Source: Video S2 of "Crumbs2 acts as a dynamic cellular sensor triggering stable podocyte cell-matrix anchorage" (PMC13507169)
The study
The authors express tagged CRB2, the related protein CRB3A and mutants of them in AB8/13 cells, an immortalised human podocyte line that does not make CRB2 by itself. They use live imaging, photobleaching, traction force microscopy and staining to ask what CRB2 does in single cells and where cells meet.

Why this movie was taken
It follows CRB2 from different cells separately. Two AB8/13 populations, both expressing full-length wild-type CRB2, were seeded together in equal numbers in a glass-bottom dish. In one, CRB2 is fused to GFP (green); in the other, to HaloTag labelled with the dye JF646 (red). Both tags sit in the extracellular part of CRB2. The single panel is an overlay of the two channels, so overlapping green and red signal looks yellow. Confocal live imaging; the paper gives about one image every 7 min for about 9 h, and the printed clock runs from 00:00 to 08:07 h. Scale bar 20 µm.

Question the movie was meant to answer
How do CRB2-expressing cells behave when they are near or touching each other, and where is each cell's CRB2 over time?

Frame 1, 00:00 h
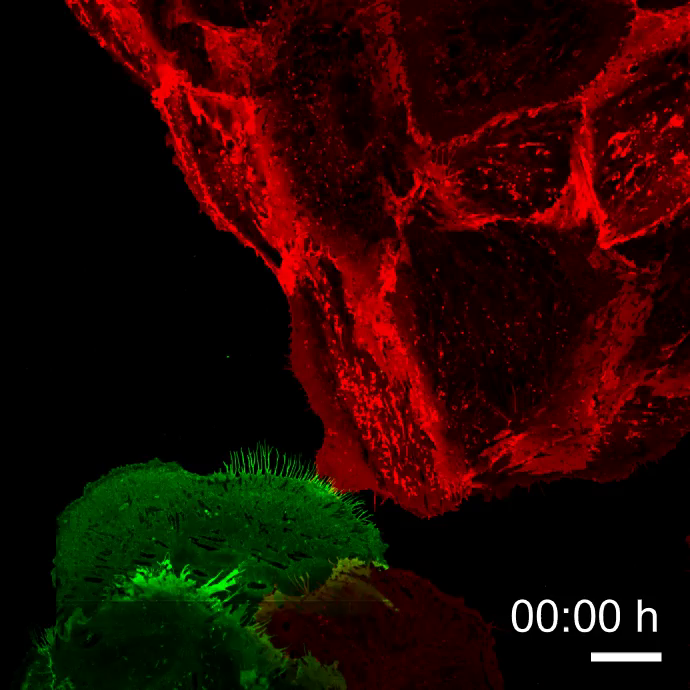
Podocytes are the kidney's filtering epithelial cells, whose interlocking foot processes meet at slit diaphragms. CRB2 is found there, and human mutations cause nephrotic disease. It spans the membrane once, with a long extracellular region and a short cytoplasmic tail that binds polarity and cytoskeletal linker proteins. AB8/13 cells lack their own CRB2, so each tag reports only the introduced protein, and giving neighbours different tags shows whose CRB2 is where. The test is whether CRB2-bearing membranes attach, repel or overlap when they meet.

At the start, CRB2-Halo cells form a cohesive island. Their CRB2 decorates the plasma membrane, concentrating in broad bands along shared borders, probably where thin margins overlap, and in puncta and streaks across the cell bodies. Expression varies: a Halo cell beside the GFP group is much dimmer.

The upper CRB2-GFP cell carries a comb of fine, CRB2-coated fibres, roughly 5–8 µm long, on the margin nearest the island. They could be filopodia or retraction fibres; one frame cannot say. Where this margin touches the island's tip, the two CRB2 pools overlap in a thin strip. The dim Halo cell already shares a wider overlap with its GFP neighbours, consistent with stacked membranes but not proof that CRB2 molecules bind each other.

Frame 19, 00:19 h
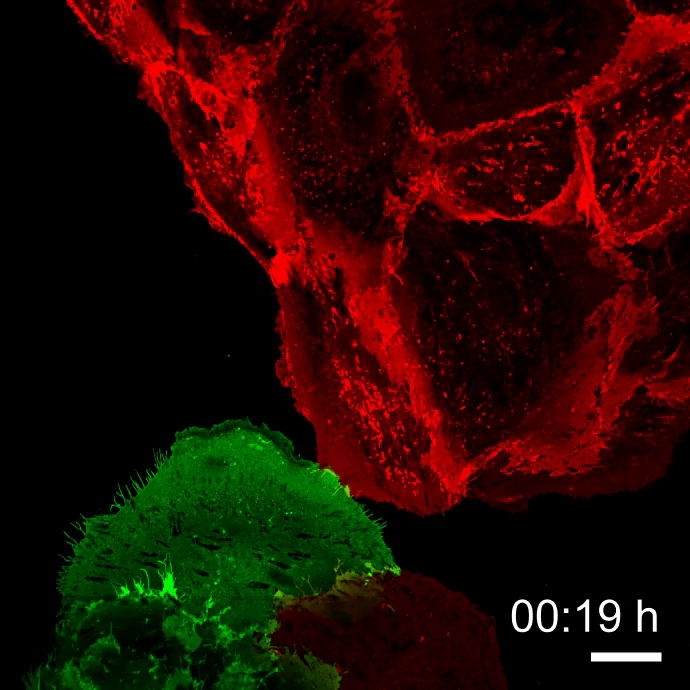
The upper GFP cell is switching between retraction and protrusion along one margin. By 00:06 its edge has drawn back from the tip of the Halo island, and the fibre comb spans the newly opened gap, several tips still overlapping Halo-CRB2. A lamellipodium then pushes out through the comb, reaching about 15 µm beyond its former base by 00:19, roughly 1 µm/min, probably by Arp2/3-driven actin assembly. It touches the island again at a small spot by 00:13, and a patch about 14 µm long overlaps by 00:19. The sheet-like contact is therefore reversible, but thin tethers outlast it.

Meanwhile, the cell's opposite shoulder recedes and leaves similar CRB2-coated fibres. This favours retraction fibres over filopodia for the original comb too: membrane tethers still anchored to the substrate or, at the island, to a neighbour.

The lower GFP cell's bright fringe breaks into spikes and shrinks, suggesting that its margin is withdrawing from its neighbour. Slits lacking CRB2 in the upper cell stay nearly fixed as its edge moves, as expected of focal adhesions, though no adhesion marker confirms this. The Halo island keeps its cohesive arrangement.

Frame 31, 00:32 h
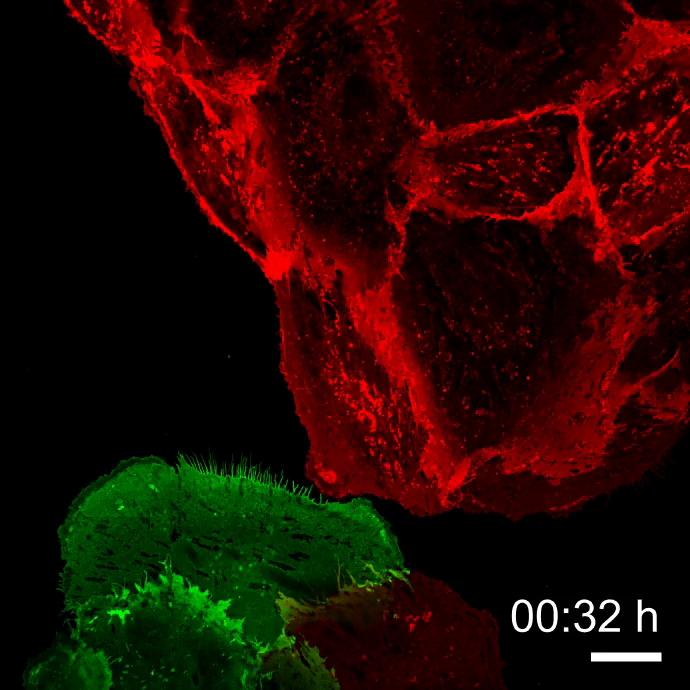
The upper GFP cell abandons its fresh contact with the Halo island and redirects its protrusion. By 00:26 its edge has pulled a few micrometres away, but fibres from both cells cross the gap: GFP-CRB2 fibres project from its margin, and thinner Halo-CRB2 fibres stretch from the island towards it. The two sheets thus separate while tethers remain, as expected if the membranes had adhered. Its forward lobe then collapses about 15 µm by 00:32, over 2 µm/min and faster than it advanced. Actomyosin contraction after adhesions released is a likely cause. Fibres again line the retreating edge, but they no longer span the vacated ground, so many attachments have probably let go. No obvious Halo signal stays on the departing margin at 00:32, so each cell visibly keeps its own CRB2.

A thin lamellipodium now spreads from the opposite shoulder, where fibres had marked withdrawal. This could be contact inhibition of locomotion, but the edge was already cycling before this contact.

The lower GFP cell's bright margin re-expands as ruffles, so its withdrawal was temporary. The dim Halo cell's overlap with its GFP neighbours persists, showing that contacts differ in lifetime.

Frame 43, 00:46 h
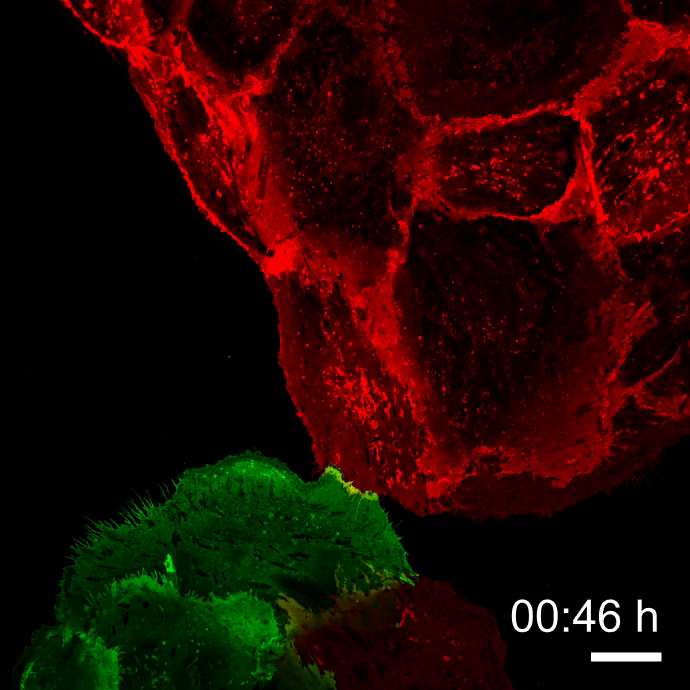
The upper GFP cell reverses again: its far shoulder draws back about 15 µm in 14 min, while the stretch that carried the fibre comb pushes out a new lamellipodium beside the island. By 00:46 this lobe has a thin leading rim backed by a CRB2-rich arc, probably ruffled membrane. Fibres now line the retreating shoulder and vanish where the edge advances, strengthening their reading as retraction fibres.

The cell also re-engages the island's tip. A 2–3 µm wide overlap of the two CRB2 pools appears by 00:39 and persists at 00:46, while the Halo corner there recedes or is covered. This return argues against lasting contact inhibition of locomotion. Stacked ruffles could produce the overlap without CRB2–CRB2 binding.

The lower GFP cell's spiky front smooths and partly withdraws, leaving a CRB2-rich patch ahead of its margin, perhaps tethered to its neighbour. Inside the island, a broad CRB2 band behind the tip thins as cohesion holds, suggesting that overlaps remodel without separation.

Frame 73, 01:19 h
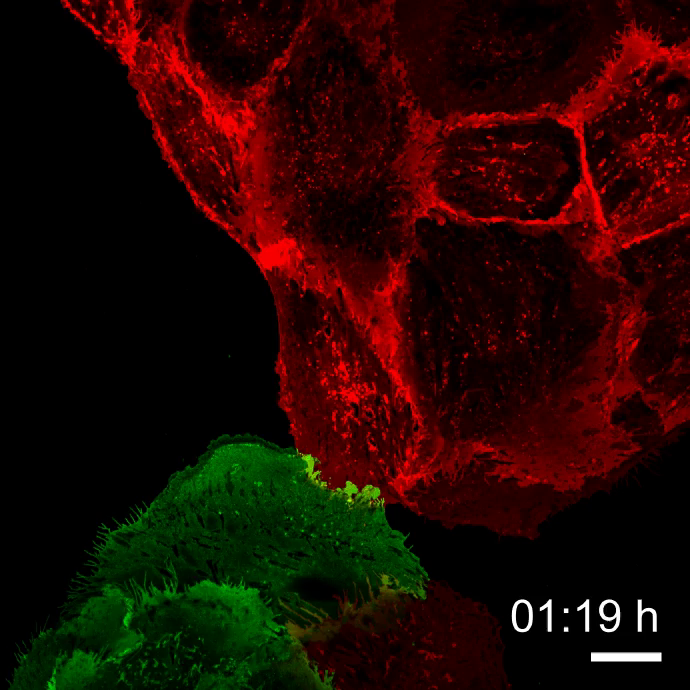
The upper GFP cell now holds its contact with the Halo island while the rest of its margin keeps cycling. The two CRB2 pools overlap in every frame from 00:39 to 01:19, longer than either earlier contact. The zone lengthens from about 18 to 31 µm and changes from a smooth strip into ragged lobes. GFP-CRB2 is about 1.5 times brighter there than in the adjoining lamella, whereas Halo-CRB2 is no brighter than in the uncovered margin of its own cell. Folding of stalled GFP protrusions over or under the neighbour would explain this one-sided rise; similarly bright arcs form at the free edge without a partner. Trans binding could also gather CRB2, but the Halo pool shows no matching increase.

That free edge advances at the shoulder by 00:59, grows a retraction comb beside the contact at 01:05, then re-protrudes there by 01:12 as the shoulder withdraws. Contact therefore restrains the edge only locally.

The lower GFP cell's ruffles flare and subside. The dim Halo cell's overlap persists, but fibres now stretch from its border, suggesting partial withdrawal. The Halo island's lower margin advances several micrometres.

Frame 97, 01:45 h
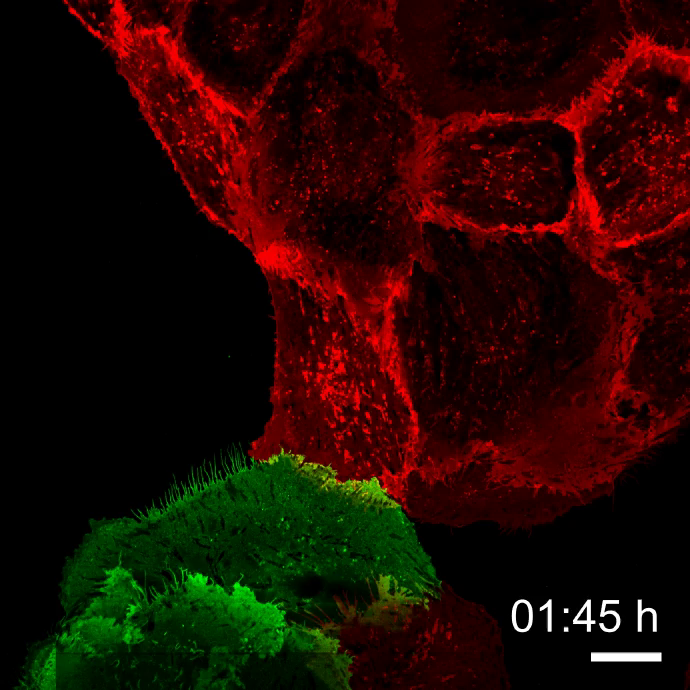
The upper GFP cell and the Halo island's tip are consolidating their contact. The ragged lobes merge into a nearly continuous seam of overlapping CRB2, lengthening from about 31 to 45 µm and now over an hour old. Both cells contribute: as the GFP cell's free lobe collapses, the Halo corner spreads roughly 13 µm along its margin. The uneven, striated overlap fits interleaved ruffles; CRB2–CRB2 binding remains possible but unproven.

Beside the seam, the free lobe peaks by 01:32, then retreats 15–20 µm by 01:45, leaving a dense comb of CRB2-coated fibres. Closest to the seam, their tips lie within a few micrometres of the edge's 01:38 position, which supports retraction fibres rather than outgrowing filopodia. The far shoulder re-protrudes as the lobe withdraws, so the alternation continues. The seam holds through this contraction, unlike the earlier contacts, suggesting stronger anchorage.

The lower GFP cell flares ruffles and advances several micrometres over the dim Halo cell, whose fibre-fringed border recedes locally while their overlap persists.

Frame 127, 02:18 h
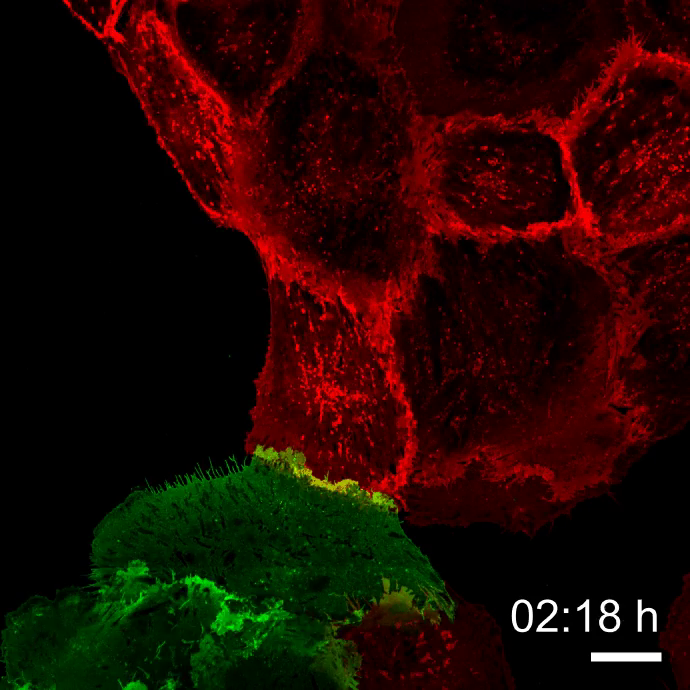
The upper GFP cell runs another full protrusion–retraction cycle while its seam with the Halo island stays put. By 01:52 a lamellipodium swallows the comb from the shoulder side, and by 01:58 it reaches the seam as the shoulder withdraws into fibres. Protrusion then swings back to the shoulder, and by 02:18 a new comb lines the margin beside the seam. Similar combs have returned there roughly every 30–40 min, so this looks like a laterally travelling actin wave, perhaps driven by alternating Rac and Rho activity, rather than a response to contact.

The overlapping CRB2 still spans about 45 µm, now for over 90 min. At its outer end a GFP-CRB2 ruffle folds several micrometres over the Halo corner by 02:18, supporting stacked membranes; trans binding remains untested.

The lower GFP cell's broad ruffles collapse into narrow CRB2-rich ridges as its outer margin spreads. The dim Halo cell's fibres shorten, yet its overlap persists.

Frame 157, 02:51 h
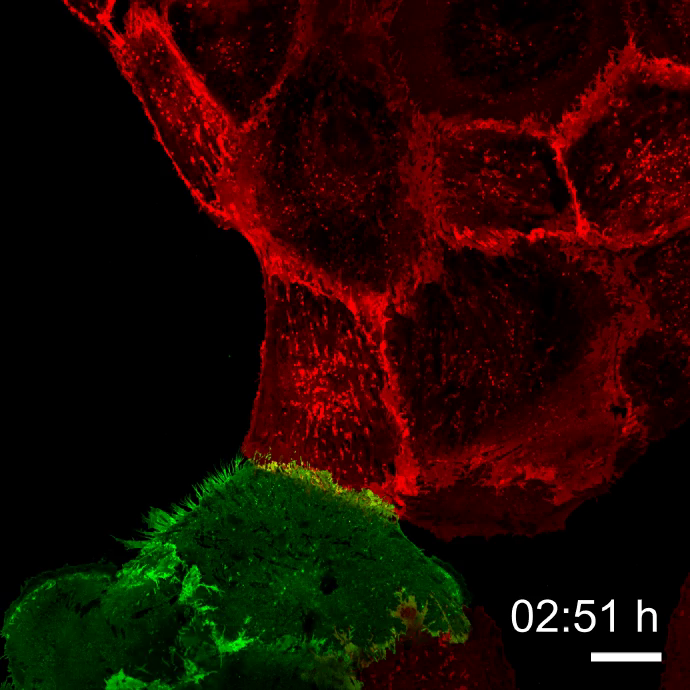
The upper GFP cell is shifting its protrusive activity away from its shoulder while the seam with the Halo island endures. The shoulder withdraws roughly 15 µm, mostly by 02:31, leaving long CRB2-coated retraction fibres. A small lobe swells beside the seam from 02:31 to 02:44, then gives way to a comb by 02:51, about 33 min after the last one. That timing fits the earlier rhythm, but the shoulder has not re-protruded, so strict alternation breaks down. Instead, a lamellipodium spreads several micrometres on the opposite flank, near the dim Halo cell.

The seam, now over two hours old, still spans about 45 µm, but its ruffled lobes flatten into a narrower, finely toothed overlap. Contact therefore outlasts the bulky ruffles, suggesting separate anchorage by adhesion molecules or substrate attachments; CRB2's own role remains unresolved.

The dim Halo cell's overlap shrinks to ragged patches as its visible border recedes. The lower GFP cell advances its outer margin about 6 µm, with a thin leading rim.

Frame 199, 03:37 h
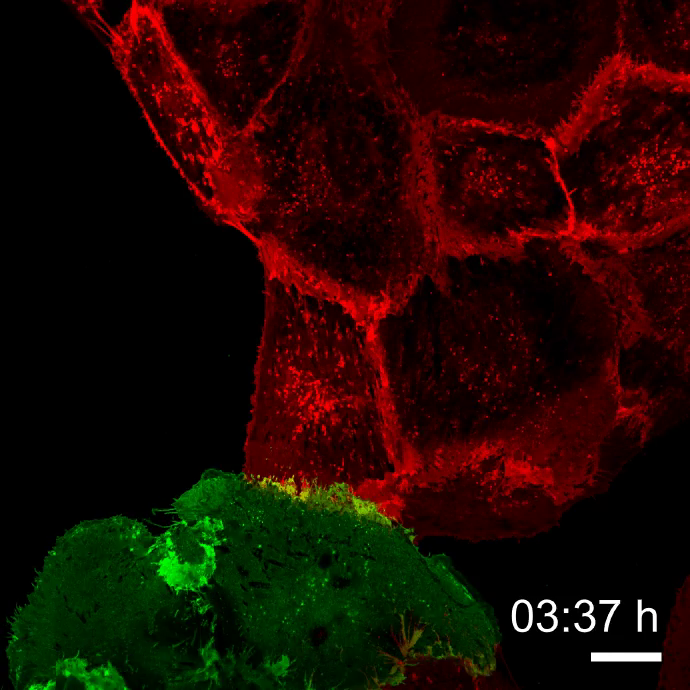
The upper GFP cell stays joined to the Halo island as the rest of it shifts toward the dim Halo cell. Its seam, now nearly three hours old, lengthens from about 46 to just over 50 µm, although its outer corner moves 5–7 µm toward the GFP cell. The two margins thus give way together instead of separating. The overlap also roughens again into teeth and lobes, so ruffling can resume without loosening contact.

The retraction comb beside the seam lasts until about 03:17, then a lobe spreads in from the shoulder side and covers most of it by 03:37. That direction still fits a lateral actin wave, but the long pause means the 30–40 min rhythm I described is not a regular clock.

The far flank advances about 9 µm as the dim Halo cell's visible border recedes. Radiating fibres carrying both CRB2 pools remain there, still rooted in the receding border, probably Halo retraction fibres held against the GFP membrane. Between the GFP cells, scattered ruffles gather into a CRB2-rich ring, probably folded, overlapping membrane.

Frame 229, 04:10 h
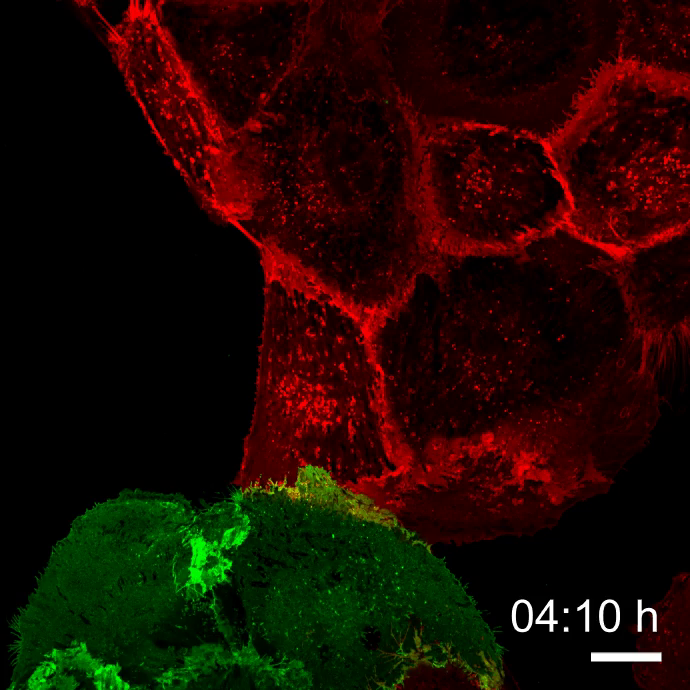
The upper GFP cell extends its overlap with the Halo island while its free edge retreats. Its lobe beside the seam collapses into a CRB2-coated comb between 03:37 and 03:50 and has not re-spread. From 03:57, a GFP-CRB2 tongue pushes about 5 µm over the Halo tip, widening the overlap into a sheet, while the seam reaches about 57 µm. Halo-CRB2 remains within it at about the level of the uncovered margin, so the membranes probably slide past one another. Contact thus permits overlap rather than halting protrusion, although CRB2–CRB2 binding remains untested.

The adjoining GFP cell, apparently the lower cell now lying alongside, advances roughly 8 µm on the shoulder side. The CRB2-rich ring between the two collapses into a ragged, elongated patch, as expected if folded membrane is sheared between moving neighbours.

At the island's outer edge, one Halo cell withdraws, leaving long retraction fibres, while its neighbour spreads about 10 µm into the vacated space. Retraction combs therefore form in Halo cells too, and borders inside the island shift without separating.

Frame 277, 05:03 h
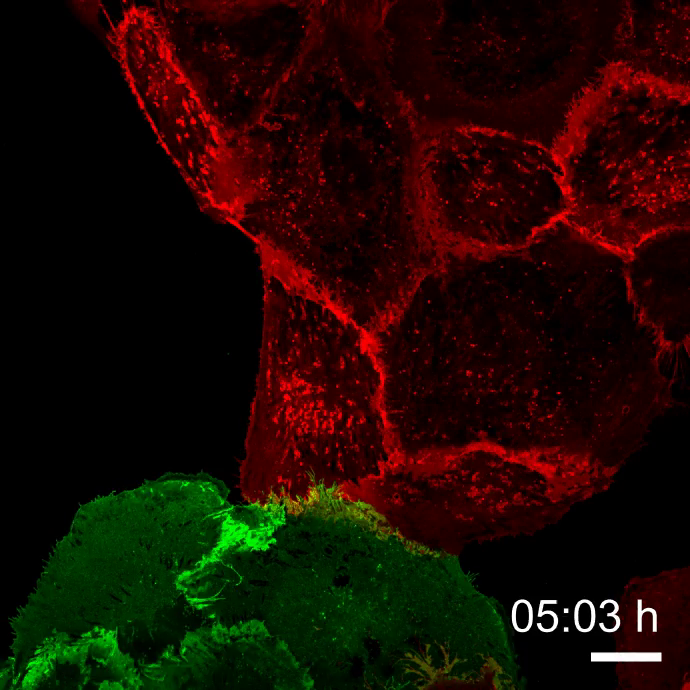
The upper GFP cell partly withdraws its tongue from the Halo tip, yet the two cells stay joined. From about 04:36 the tongue's smooth front frays, and by 05:03 it has receded about 5 µm into fine GFP-CRB2 spikes lying over the Halo cell. These are probably retraction fibres anchored on the neighbour, although some could be new filopodia. Overlapping CRB2 now spans about 60 µm, over four hours after contact, as the seam creeps outward beneath the lowest Halo cell; the joint therefore outlasts individual protrusions. Halo-CRB2 is not visibly carried away with them.

The adjoining GFP cell keeps advancing. The CRB2-rich patch between the GFP cells slides steadily about 10 µm (0.2 µm/min) to the seam's inner end, trailing curved fibres, as expected of folded membrane dragged along a moving border. A lobe then spreads from that cell toward the island after 04:49.

In the lowest Halo cell, scattered ruffles condense into a sharp CRB2 arc, perhaps a cell border emerging. The dim Halo cell's border recedes further, leaving branched fibres carrying both CRB2 pools.

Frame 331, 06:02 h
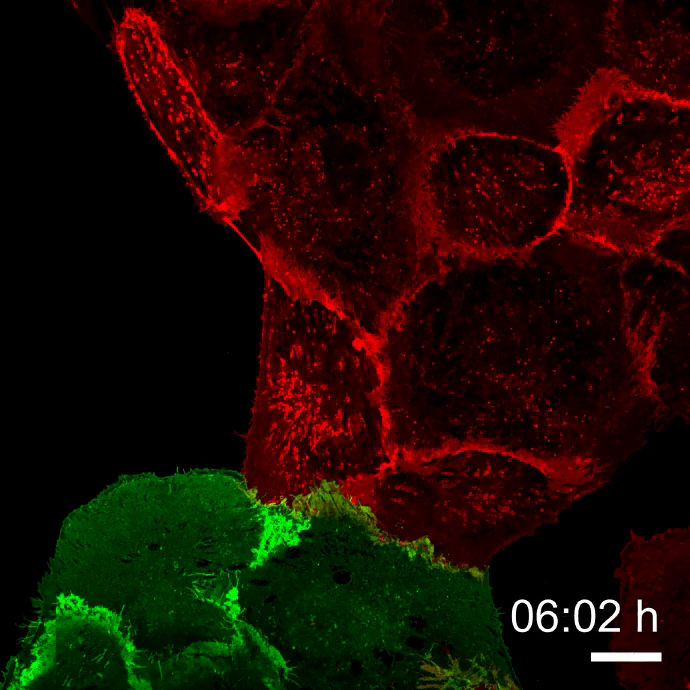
The adjoining GFP cell now completes its own contact with the Halo island. Its lobe swings back and forth: a thin rim nears the Halo tip at 05:09, shifts away by 05:22, returns to touch it around 05:29, then leaves a retraction comb by 05:49 before re-spreading. Contact holds from 05:29 onward, and a narrow strip of overlapping CRB2 is clear there by 06:02. Edge cycling is therefore not peculiar to the upper GFP cell.

The upper cell's spiky tongue refills into a continuous sheet over the Halo tip. Its seam grows roughly 10 µm outward as the lowest Halo cell's corner extends beside it, while the adjoining cell takes over the seam's inner end. The CRB2-rich patch between the GFP cells slides another 10 µm or so, stretches into a nearly continuous band, then splits by 06:02, probably torn as the membranes shear.

Within the island, a small Halo cell rounds up without losing its neighbours, while an outer cell spreads downward, broadening a fibrous CRB2 border. The lowest cell's arc persists, supporting a true cell border.

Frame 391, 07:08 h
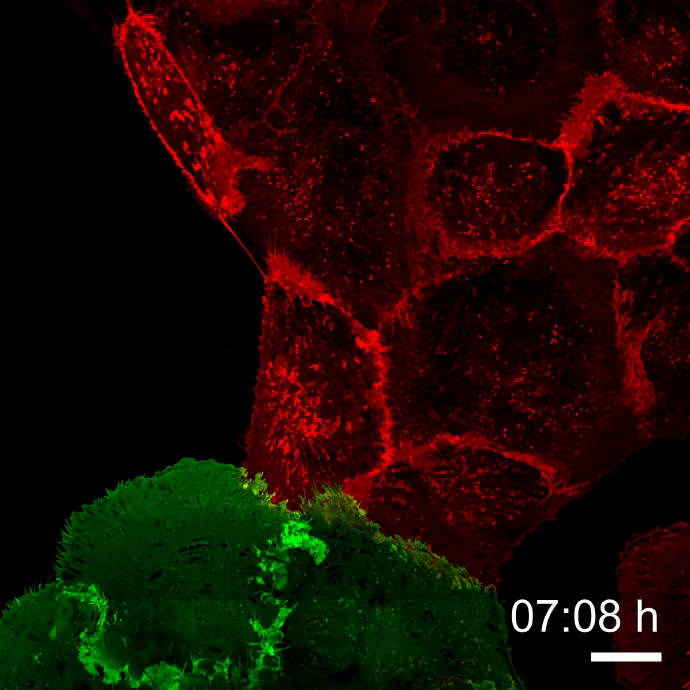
The adjoining GFP cell now builds a firmer joint with the Halo tip. Its narrow strip of overlapping CRB2 grows from about 06:22 into ragged lobes roughly 17 µm long, much as the upper GFP cell's first lasting seam developed. That older seam holds at about 60 µm, over six hours after contact, although its tongue is spiky again. Across it, GFP-CRB2 is nearly twice as bright as in the adjoining lamella, while Halo-CRB2 barely exceeds its own cell's level.

Between these GFP cells, the torn CRB2-rich patches reconnect: a ruffle flares over the adjoining cell around 06:22–06:35, collapses by 06:41, and leaves a toothed border about 40 µm long. GFP-CRB2 thus gathers in folded margins at both same-tag and mixed-tag contacts, but nothing here shows binding across them.

The mixed fibres left by the dim Halo cell thin to a few branches by 06:41 and are nearly gone by 07:08. That cell's body has already receded beyond the field, so whether its contact ended cannot be seen. The lowest Halo cell's free margin draws into a smooth concave arc, probably tensed by actomyosin between its anchored corners, without breaking the seam.

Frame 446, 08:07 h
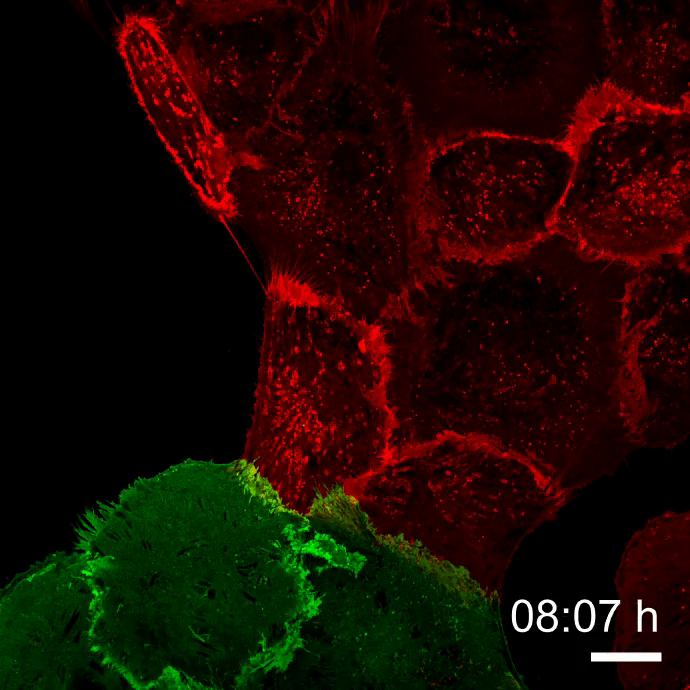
The adjoining GFP cell consolidates its seam with the Halo tip while its free shoulder withdraws, repeating the upper cell's earlier behaviour. Ragged lobes of overlapping CRB2 merge after 07:28 into a broader, striated zone about 22 µm long by 08:07. Meanwhile the shoulder retreats roughly 5 µm, leaving lengthening, CRB2-coated retraction fibres. Contact again stabilises the edge only locally, and the older 60 µm seam persists, now over seven hours after contact.

The border between these GFP cells shifts about 10 µm toward the upper cell. Its scattered CRB2 patches join into a more continuous band, while a ruffle stretches across the upper cell, probably one membrane sliding over the other. Their shared tag hides which cell owns it.

In the island, the thread beside the corner Halo cell lengthens as that cell's fibre-fringed border recedes, but neighbours remain joined. CRB2 from the two populations still overlaps mainly at contacts, with no obvious wholesale exchange. Durable attachment and overlap are clear; direct CRB2–CRB2 binding is not.

